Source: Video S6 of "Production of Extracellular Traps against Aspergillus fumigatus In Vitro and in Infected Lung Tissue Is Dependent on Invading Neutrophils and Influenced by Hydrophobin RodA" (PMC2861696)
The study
The authors examine how neutrophils respond to the fungus Aspergillus fumigatus, using human neutrophils in culture and a mouse model of early lung infection. Lung tissue from infected mice is cut and imaged while still alive.

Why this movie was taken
It is one of several showing neutrophils and fungal material in living lung slices. A Lys-EGFP mouse, whose neutrophils are green, received swollen A. fumigatus conidia stained with calcofluor white into the trachea. About 7 h later the lung was filled with agarose, cut with a vibratome and kept in PBS at 37°C. Two-photon microscopy (800 nm excitation) at a fixed focal depth. Green: neutrophils. Light blue: fungal elements (calcofluor). Dark blue: lung tissue (second harmonic signal). Red: DNA stained with Sytox Orange, including nuclei of cells cut open during preparation. Single panel; the printed clock runs from 0 to 19 min over 240 frames, roughly 5 s apart. Scale bar 20 µm.

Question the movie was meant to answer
How do neutrophils behave in infected lung tissue over time, and how, if at all, do they interact with fungal elements there?

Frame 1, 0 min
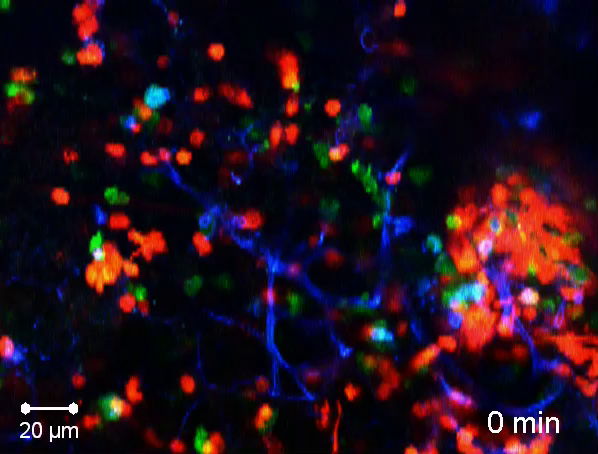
This is living alveolar lung about 7 h after swollen *Aspergillus* conidia reached the airways. Collagen, seen by its second harmonic signal, forms the thin branching struts of the alveolar walls, with dark airspaces between them. Neutrophils normally leave the capillaries in these walls, crawl toward inhaled spores and engulf them, or attack with oxidants and granule proteins. In other settings they can also expel chromatin as extracellular traps. The movie will show whether they patrol, converge on fungus, carry it or release DNA around it.

Recruitment is already well under way: EGFP-bright neutrophils are scattered through the tissue, several lined up along a collagen strut. Some overlap or abut calcofluor-labelled fungus, including a clump about 10 µm or more across, probably several conidia, at the edge of a large DNA-rich mass. This suggests uptake or attachment, but one optical plane cannot separate the two. I see no clear hyphae.

Sytox, which intact cells exclude, mostly marks compact, nucleus-sized bodies, as expected of cells opened by the blade. The confluent mass, roughly 50 µm wide, could be packed dead cells, spilled chromatin or traps; its shape alone does not decide. Motility cannot be judged yet.

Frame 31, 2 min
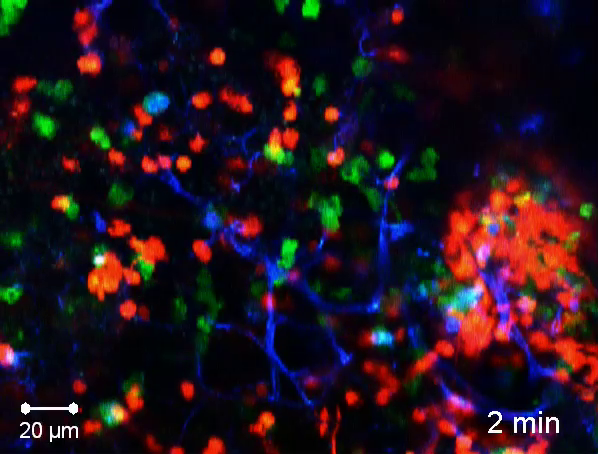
The neutrophils are alive and actively crawling: EGFP-bright cells change shape and relocate while the collagen struts and Sytox-marked bodies around them hold their arrangement, so this is self-driven movement rather than tissue flow. One leaves a pair of DNA-positive bodies at the upper left and covers nearly 20 µm, roughly 7 µm/min, probably by actin-driven protrusion.

Neutrophils also stop at dead material. One reaches an isolated Sytox-positive nucleus, presses against it and stays for about a minute, perhaps sampling it or drawn by damage signals.

The neutrophil beside the small fungal particle on the left-hand DNA clump, and the one at the lower left, keep contact with their calcofluor signal, as expected if they hold or have engulfed spores. The large isolated fungal clump keeps no obvious neutrophil.

More neutrophils are now in view, through migration into the plane or slight focal drift. The large DNA mass barely changes, and no neutrophil visibly releases chromatin.

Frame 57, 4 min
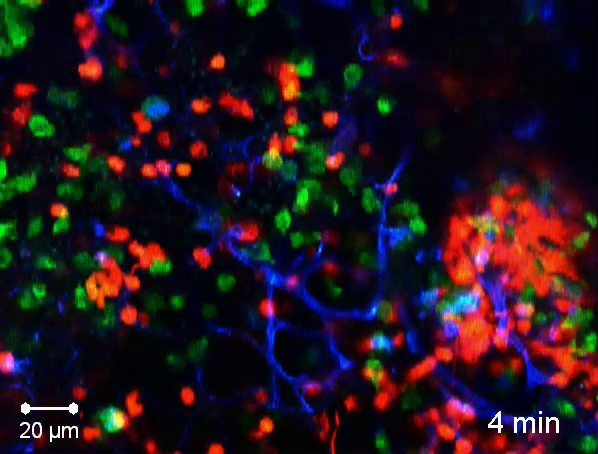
Neutrophils are gathering quickly in this plane, chiefly on the left around the small DNA-positive clumps and in the tissue near the upper collagen struts. Many appear dim and then brighten, as if cells were crawling up from deeper layers, perhaps toward damage signals at the cut surface. The lower alveolar walls also sharpen, so slight focal drift may inflate the increase. The new cells exclude Sytox, so their membranes are intact.

Contact times differ. The neutrophil at the isolated nucleus on the left stays pressed against it throughout, longer than the minute I first estimated. The lower-left neutrophil also keeps its fungal signal and barely travels. At the left clump, however, EGFP and calcofluor overlap fades, leaving a weaker fungal spot with dimmer neutrophils nearby, so that association was either brief or has left the focal plane.

The large isolated fungal clump still attracts no clear neutrophil, so nearness to fungus alone does not explain the gathering. I see no chromatin release.

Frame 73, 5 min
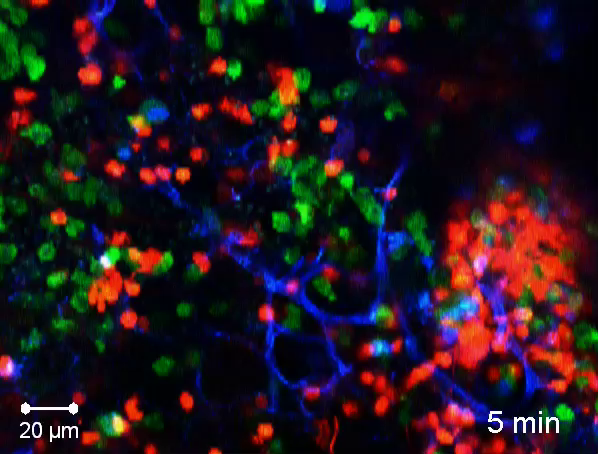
Neutrophils are now making selective contact with fungus where dead cells lie alongside. At the left DNA clump, an EGFP-bright cell crawls up, stretches toward the calcofluor-labelled particle and stays beside it to the end of the interval. The association that faded earlier has therefore been renewed, by the same neutrophil or another. The particle brightens too, so it may be moving into focus.

The large isolated fungal clump also gains its first bright neighbour: a neutrophil appears within seconds, probably from another depth, and presses onto the adjacent Sytox-positive body, overlapping it. Fungal products and damage signals could both be drawing it. A dim EGFP rim already surrounds this clump, so my earlier "no neutrophil" may have missed a phagocyte holding it, perhaps a weakly EGFP-positive macrophage.

The neutrophil at the isolated nucleus loosens its contact, while the lower-left one keeps its fungal signal. Several neutrophils show dark, Sytox-free nuclei, and I see no chromatin release.

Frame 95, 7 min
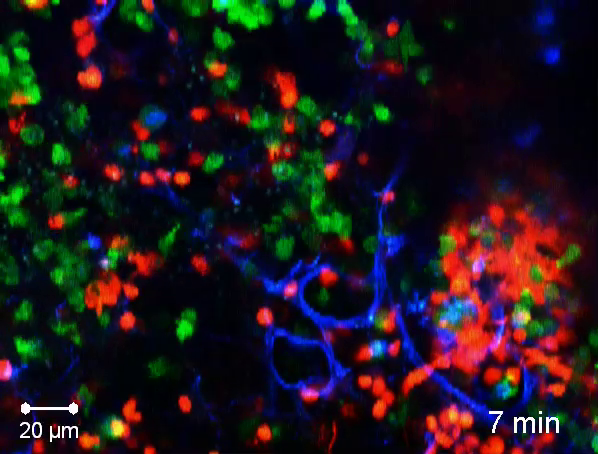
Neutrophils are now joining the large DNA-rich mass, which holds its own calcofluor-labelled fungus. Several EGFP-bright cells trail from beside the tall collagen strut across the gap. At least one covers roughly 10 µm in about a minute, reaches the rim and stays, overlapping Sytox-positive material. In the small airspace beneath the mass, another EGFP-bright cell stretches from a DNA-positive body onto a fungal body at about 6 min, cups one side of it and is still there as the interval ends. Recruitment to this area therefore looks active. Chemoattractants from dead cells, fungus or earlier-arriving neutrophils could guide it; swarms in zebrafish wounds use leukotriene B4 in this way (PMC7372224), but this movie cannot identify the signal.

Contacts with smaller targets turn over. The neutrophil on the Sytox-positive body beside the large isolated fungal clump departs, while the clump stays put. At the left clump, neutrophil and particle remain together for most of the interval, then both fade abruptly. Nearby collagen changes too, so a focal shift is likelier than killing or transport. The lower-left cell keeps its fungal signal, but it has stayed rounded and fixed beside Sytox-positive material since the start, so it could be a macrophage or a dying phagocyte rather than a patrolling neutrophil. I see no chromatin release.

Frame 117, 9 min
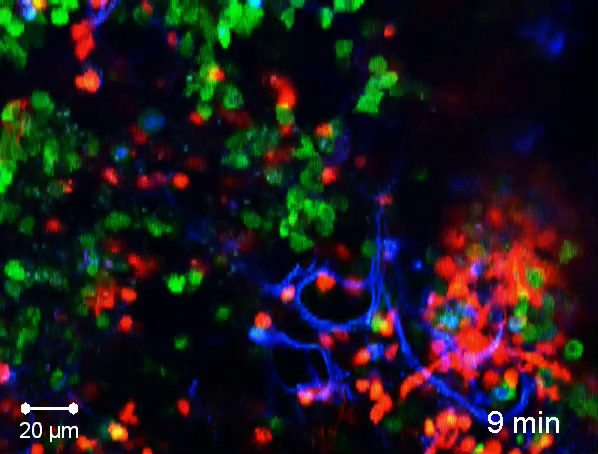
Neutrophils are now clustering with each other as well as handling fungus. Loosely spaced cells above and left of the tall collagen strut pack into a tight knot. Near the upper strut, scattered cells converge in little over a minute around a dim Sytox-positive body, and the centre of the group moves about 7 µm. A pair in the lower-left airspace also advances together, at roughly 10 µm/min, toward the tissue around the left DNA clump. Such coordination suggests a shared attractant gradient, perhaps reinforced by neutrophils themselves, as in swarms elsewhere.

In the upper group, a neutrophil overlapping a small calcofluor spot travels with it for about 7 µm in a minute, as expected of a cell carrying a spore. At the left clump, a neutrophil curls into a ring with a Sytox-free centre, probably its nucleus, beside the fungal particle. It holds on for over a minute before both fade; ingestion remains unproven.

A rounded fungal body emerges beside a lower alveolar wall, with a dim EGFP-positive cell against its underside, while the wall's collagen fades. It may have risen into focus or been brought there by that cell. More neutrophils occupy the far flank of the large DNA-rich mass, whose patchier look probably reflects focal drift rather than DNA clearance. I see no chromatin release.

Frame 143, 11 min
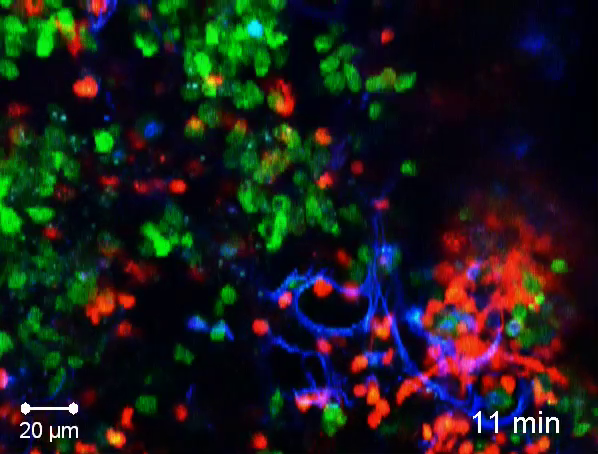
Neutrophils now gather on one fungal body, and it starts to move. At the lower alveolar wall, the cell beneath the rounded calcofluor-labelled body stays against it while others crawl in from the airspace, and by about 10 min at least three flank it. The body then separates from the dead nucleus beside it, drawing out a thin tail, and travels about 24 µm past the surrounding tissue in just over two minutes. That is roughly 11 µm/min, close to the crawling speed of the cells themselves. One neutrophil ends up across its middle, making the material look divided. Pulling or carrying by several neutrophils is therefore likely. The tail could be fungal, but collagen of the adjoining wall fades at the same time, so a torn tissue strand could contribute.

A bright fungal spot inside the upper neutrophil group also advances roughly 10 µm among the cells, consistent with carriage. On the far flank of the large DNA mass, calcofluor outlines a ring about 5 µm across, as the wall of a swollen spore might, with neutrophils pressed against it. Elsewhere, a neutrophil contacts a small particle for about a minute, then loosens; that particle stays put.

Clustering continues: the airspace pair moves back toward another crawling neutrophil, and together they form a knot, while the upper group enlarges. The large DNA mass stays largely unchanged, with no visible chromatin release.

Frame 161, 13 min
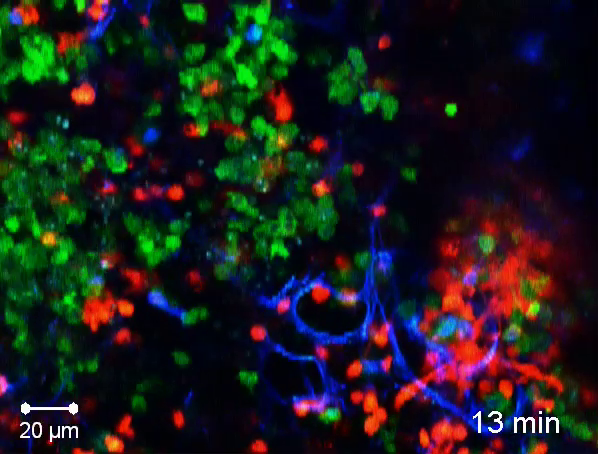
Clustering is now consolidating: on the left, loosely spaced EGFP-positive neutrophils pack into a nearly continuous sheet, and the upper-right group rounds up from a loose row. Cells keep changing neighbours within these groups, so they are probably held by shared attractants rather than fixed adhesion.

A rounded neutrophil beside this sheet waits for about half a minute, then stretches toward a small fungal particle and finally overlaps it, with another cell close behind. The particle does not move, so this looks like capture or probing, with uptake unproven.

The elongated fungal material in the lower airspace moves nearly 20 µm further, at about 13 µm/min. The neutrophil across its middle slides back to the tail and stays there, so a cell remains attached, but none clearly leads; it may push, or a partner in front may lie out of focus. A torn strand recoiling on its own should slow down, and this does not, although part of the tail could be collagen. The fungal spot in the upper group has stalled.

A neutrophil covers a pre-existing Sytox-positive body on the left, giving overlap without visible DNA spreading. The large DNA mass holds steady.

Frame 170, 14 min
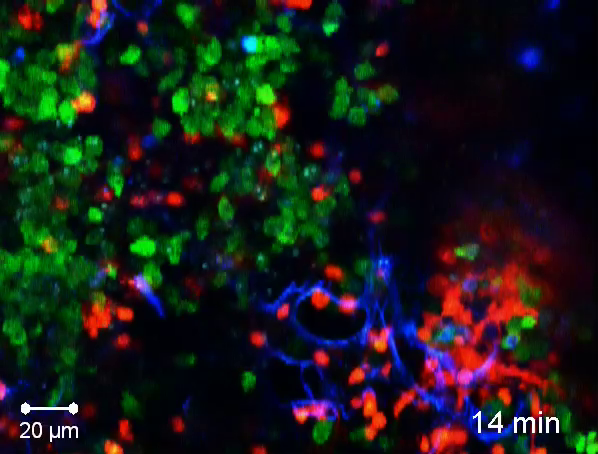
The neutrophils are packing into more compact clusters. The upper group draws its edges in around a Sytox-positive body and separates from the looser cells below, while a bright fungal spot stays at its rim. The upper-left cluster extends up against another pre-existing DNA-positive body. Shared attractants probably still guide them, with dead cells or nearby fungus as possible sources.

The elongated material advances about another 10 µm without slowing. A neutrophil ahead of it stretches toward its leading tip, then rounds up beside it, while the trailing neutrophil loses contact later. Pulling therefore fits better than my earlier pushing suggestion, and a speed sustained for over four minutes argues against the simple recoil of a torn strand.

Beside the left sheet, the neutrophil at the small particle keeps contact and ends up elongated, as if probing; a second neutrophil settles against the neighbouring particle. Neither shows clear uptake. The large DNA mass changes only in patches, alongside fading collagen, so focal drift is likely; I see no chromatin release.

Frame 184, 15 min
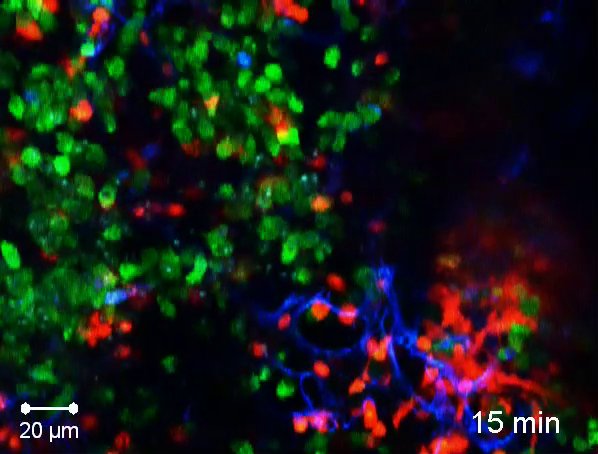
The neutrophils are reorganising around fixed targets: the compact clusters loosen into separate bright cells, while several line up and bridge the gap between the left sheet and the central group. Tighter clustering was therefore not a stable state, although a tissue shift of a few µm contributes to the changed view.

The elongated material travels roughly 12 µm further, mostly late in the interval, swings round and reaches the edge of the left neutrophil sheet. Its path exceeds that of the nearby tissue and now turns a corner, which passive recoil would not readily do. Neutrophils have therefore probably brought fungus to a larger cluster, although no cell is clearly attached throughout.

Dead material competes with fungus for attention. The neutrophil probing the small particle slides off it and curls over the neighbouring Sytox-positive body, while the particle stays behind, arguing against uptake by that cell. In the upper group, another neutrophil crawls onto a pre-existing DNA-positive body and overlaps it. Neither shows spreading DNA, so contact or engulfment fits better than chromatin release. The upper fungal spot moves little beyond tissue drift.

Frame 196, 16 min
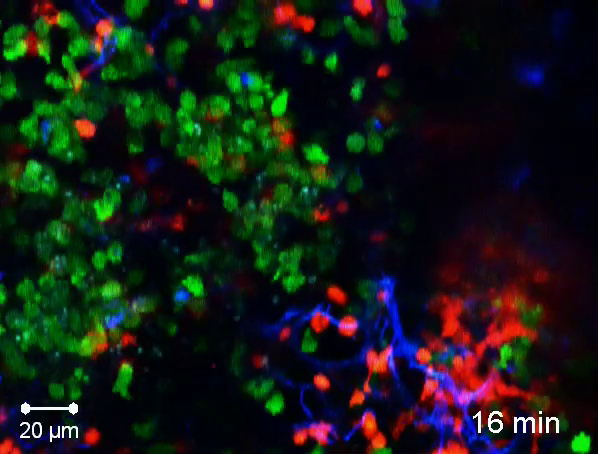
The neutrophils are packing together again. The upper group thickens and merges with the central cells into one band, while the bridge toward the left sheet thins. The tissue slides about 5 µm, so some of this could be focal change, but cells also rearrange within the band, as expected of an ongoing swarm-like response.

Contacts with dead cells are brief. The neutrophil on the DNA-positive body in the upper group stretches, slides off and ends roughly 10 µm away, leaving the body behind; my engulfment option there now looks unlikely. At the upper left, neutrophils overlap another such body, then flank it.

The elongated material now barely outpaces the tissue and lies among neutrophils. Below the former bridge, calcofluor signal overlaps a neutrophil, then resolves as a particle beside it, so attachment or release fits as well as uptake.

A thin Sytox streak along the upper-left strut comes clearly into view as a bright neutrophil moves off the strut. It resembles stretched chromatin, but a tapered DNA-positive body already pointed along this line at 14 min, so the neutrophil was probably hiding it; a strut tilting into focus could also contribute.

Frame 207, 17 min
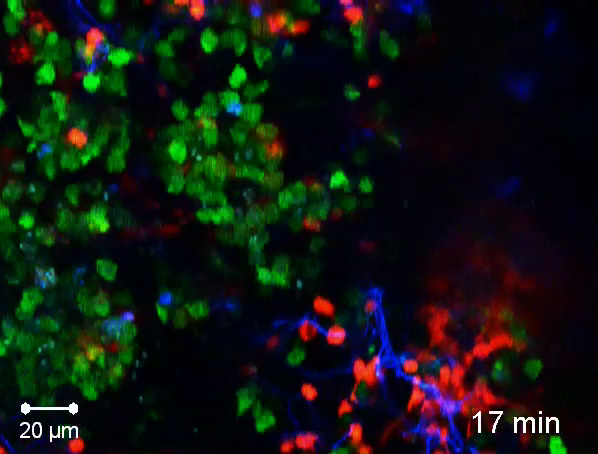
The neutrophils are now sorting into separate compact clusters. The broad band breaks up as the upper group draws into a rounded mass and a gap opens toward the left sheet. Around the isolated DNA-positive body on the left, elongated neutrophils stream down one side and curl into a loose ring. One presses briefly against the body and leaves it intact, so it seems to be a place they sample, and perhaps a source of damage signals, more than something they engulf.

The bright fungal spot advances about 6–7 µm beyond the tissue shift, deeper into the upper group. It had looked stalled, so this revives the idea that neutrophils carry or push it, though uptake remains unproven. The elongated material stays beside the lower-left cluster, which rounds up around it.

The Sytox streak along the upper-left strut persists for most of the interval, then fades without spreading as a neutrophil overlaps the neighbouring DNA-positive body. A focal change now fits better than stretched chromatin, and I see no clear chromatin release.

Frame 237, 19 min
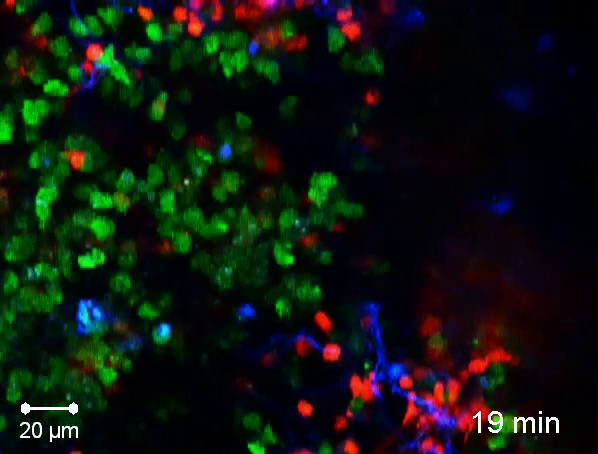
The neutrophils reverse the sorting I described: the ring around the isolated DNA-positive body opens, its cells crawl down and across the gap, and the left sheet rejoins the central group in a looser field. The clusters are therefore transient and probably follow shifting attractants. The body itself stays intact while neutrophils cross its edge.

On the airspace side of the lower-left cluster, one neutrophil takes hold of a fungal particle 4–5 µm across. It touches the particle at about 17 min, wraps around one side within seconds, then rounds up with the particle at one pole and keeps it for about two minutes. For part of that time the two move together by about 8 µm past the tissue. This is the clearest sign of carriage by a single cell, and probably of phagocytosis, though one plane cannot prove closure around the particle. The bright fungal spot also keeps travelling with the upper group, about 10 µm beyond a tissue slide of 7–9 µm.

A granular clump, probably fungal, emerges beside the lower-left cluster as that cluster dims and the large DNA mass thins, so focal change likely contributes. Sytox signal never spreads from a neutrophil here. Across the movie, I see mobile swarm-like behaviour and fungal contact, but no clear trap release.

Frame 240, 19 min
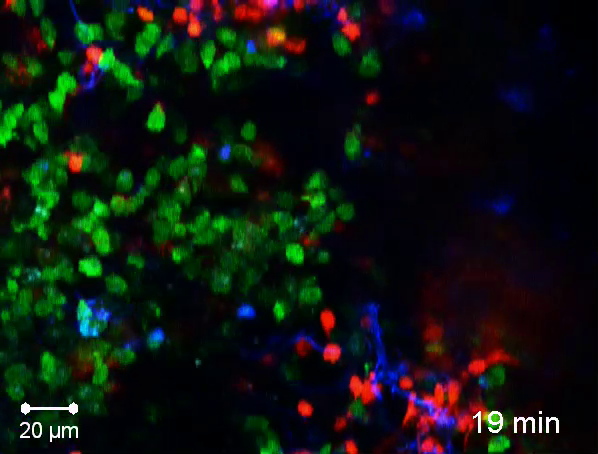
The neutrophils keep probing during these last 15 seconds or so, but the swarm-like pattern holds. One EGFP-bright neutrophil comes up against the left flank of the granular, probably fungal clump and overlaps its edge while the clump stays put, as in contact or early attachment. The smaller particle nearby keeps its strong calcofluor signal but loses about half of its overlapping EGFP, leaving a dim rim on one side, and it shifts only 2–3 µm. The neutrophil that had been holding it is probably tilting out of the focal plane or letting go; 15 seconds cannot decide between them.

Along the upper tissue edge, EGFP brightens over a pre-existing Sytox-positive body, consistent with a neutrophil crawling onto dead material or rising into focus. A thin Sytox-positive arc appears among the left-hand neutrophils, but collagen signal appears beside it, so a wall strand entering focus fits better than expelled chromatin. The bright fungal spot barely moves, so any carriage has paused. Living neutrophils still show no clear trap release.

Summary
Neutrophils leave lung capillaries, follow chemical cues and attack fungus by uptake, secreted toxins or, in other settings, DNA traps. At 0 min, EGFP-positive neutrophils were scattered among collagen struts, DNA-positive dead cells and calcofluor-labelled fungus. By 2 min they were clearly crawling, at roughly 7–10 µm/min. Their number in this plane more than doubled by 5 min and kept rising until about 14 min, by which time they formed dense groups, probably under shared attractants.

These groups were unstable: they packed together, loosened, merged and separated from 14 to 19 min. Individual neutrophils touched fungal particles and dead nuclei, often briefly, but some contacts lasted minutes. From about 10 min, at least three neutrophils flanked a fungal body at an alveolar wall; it came free and travelled about 60 µm past the tissue, at a steady 10–15 µm/min, to the edge of a neutrophil cluster by 15 min. A bright fungal spot moved with the upper group late on, and one neutrophil wrapped and held a spore-sized particle from about 17 to 19 min.

The tissue itself slid by roughly 20–35 µm, depending on place, and the focal plane changed, so neither the full rise in neutrophils nor the apparent thinning of the large DNA mass can be taken at face value.

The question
The movie answers much of the question. It clearly shows that neutrophils are alive, highly motile and gather in swarm-like groups (compare 0, 5 and 13 min), then rearrange (16 and 19 min). They also contact fungus: one stands against a particle at the left DNA clump at 5 min, another cups a fungal body beneath the large DNA mass from 6 min, and another overlaps a clump at 19 min.

They probably also move fungus. The material freed at about 10 min kept its speed for several minutes, turned and had neutrophils against it for most of its path, which fits pulling or carrying better than the recoil of a torn strand, although part of its tail may be collagen. Between 13 and 19 min the bright fungal spot moved roughly 20–25 µm beyond the tissue slide, among neutrophils. The particle held after 17 min moved about 8 µm with a single cell. In the same study's culture movie, neutrophils also bring a short hyphal fragment to a larger one. One plane cannot establish uptake, and killing was not measured. I saw no clear trap release, but short, single-plane imaging cannot exclude it.

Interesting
1. *Clusters form and dissolve within minutes.* Neutrophils may follow short-lived, self-amplified signals, such as the leukotriene B4 relays that organise swarms against fungal targets too large for one cell (PMC9576560). I am confident of the rearrangement, unsure of the cause. Volume imaging with drift correction, with and without a leukotriene-receptor blocker, would test it.

2. *Neutrophils visit dead nuclei as well as fungus.* One left a small particle for a neighbouring DNA-positive body at about 15 min. Damage signals, including those made by slicing, may compete with fungal cues; in zebrafish wounds, contact with necrotic tissue itself triggers neutrophils to make attractant (PMC7372224). The visits are clear; preference is a guess. Tracking contact times in uninfected slices, or in intact lung, would separate infection from cutting damage.

3. *Faint, calcofluor-like puncta appear among the neutrophil groups from about 7 min and are plentiful by 13 min.* They could be ingested spores or shed wall fragments being spread by the cells, but also autofluorescence or collagen signal. I have low confidence. Spectral imaging, unstained-spore controls and z-stacks with a membrane marker would show what they are and whether they lie inside cells.

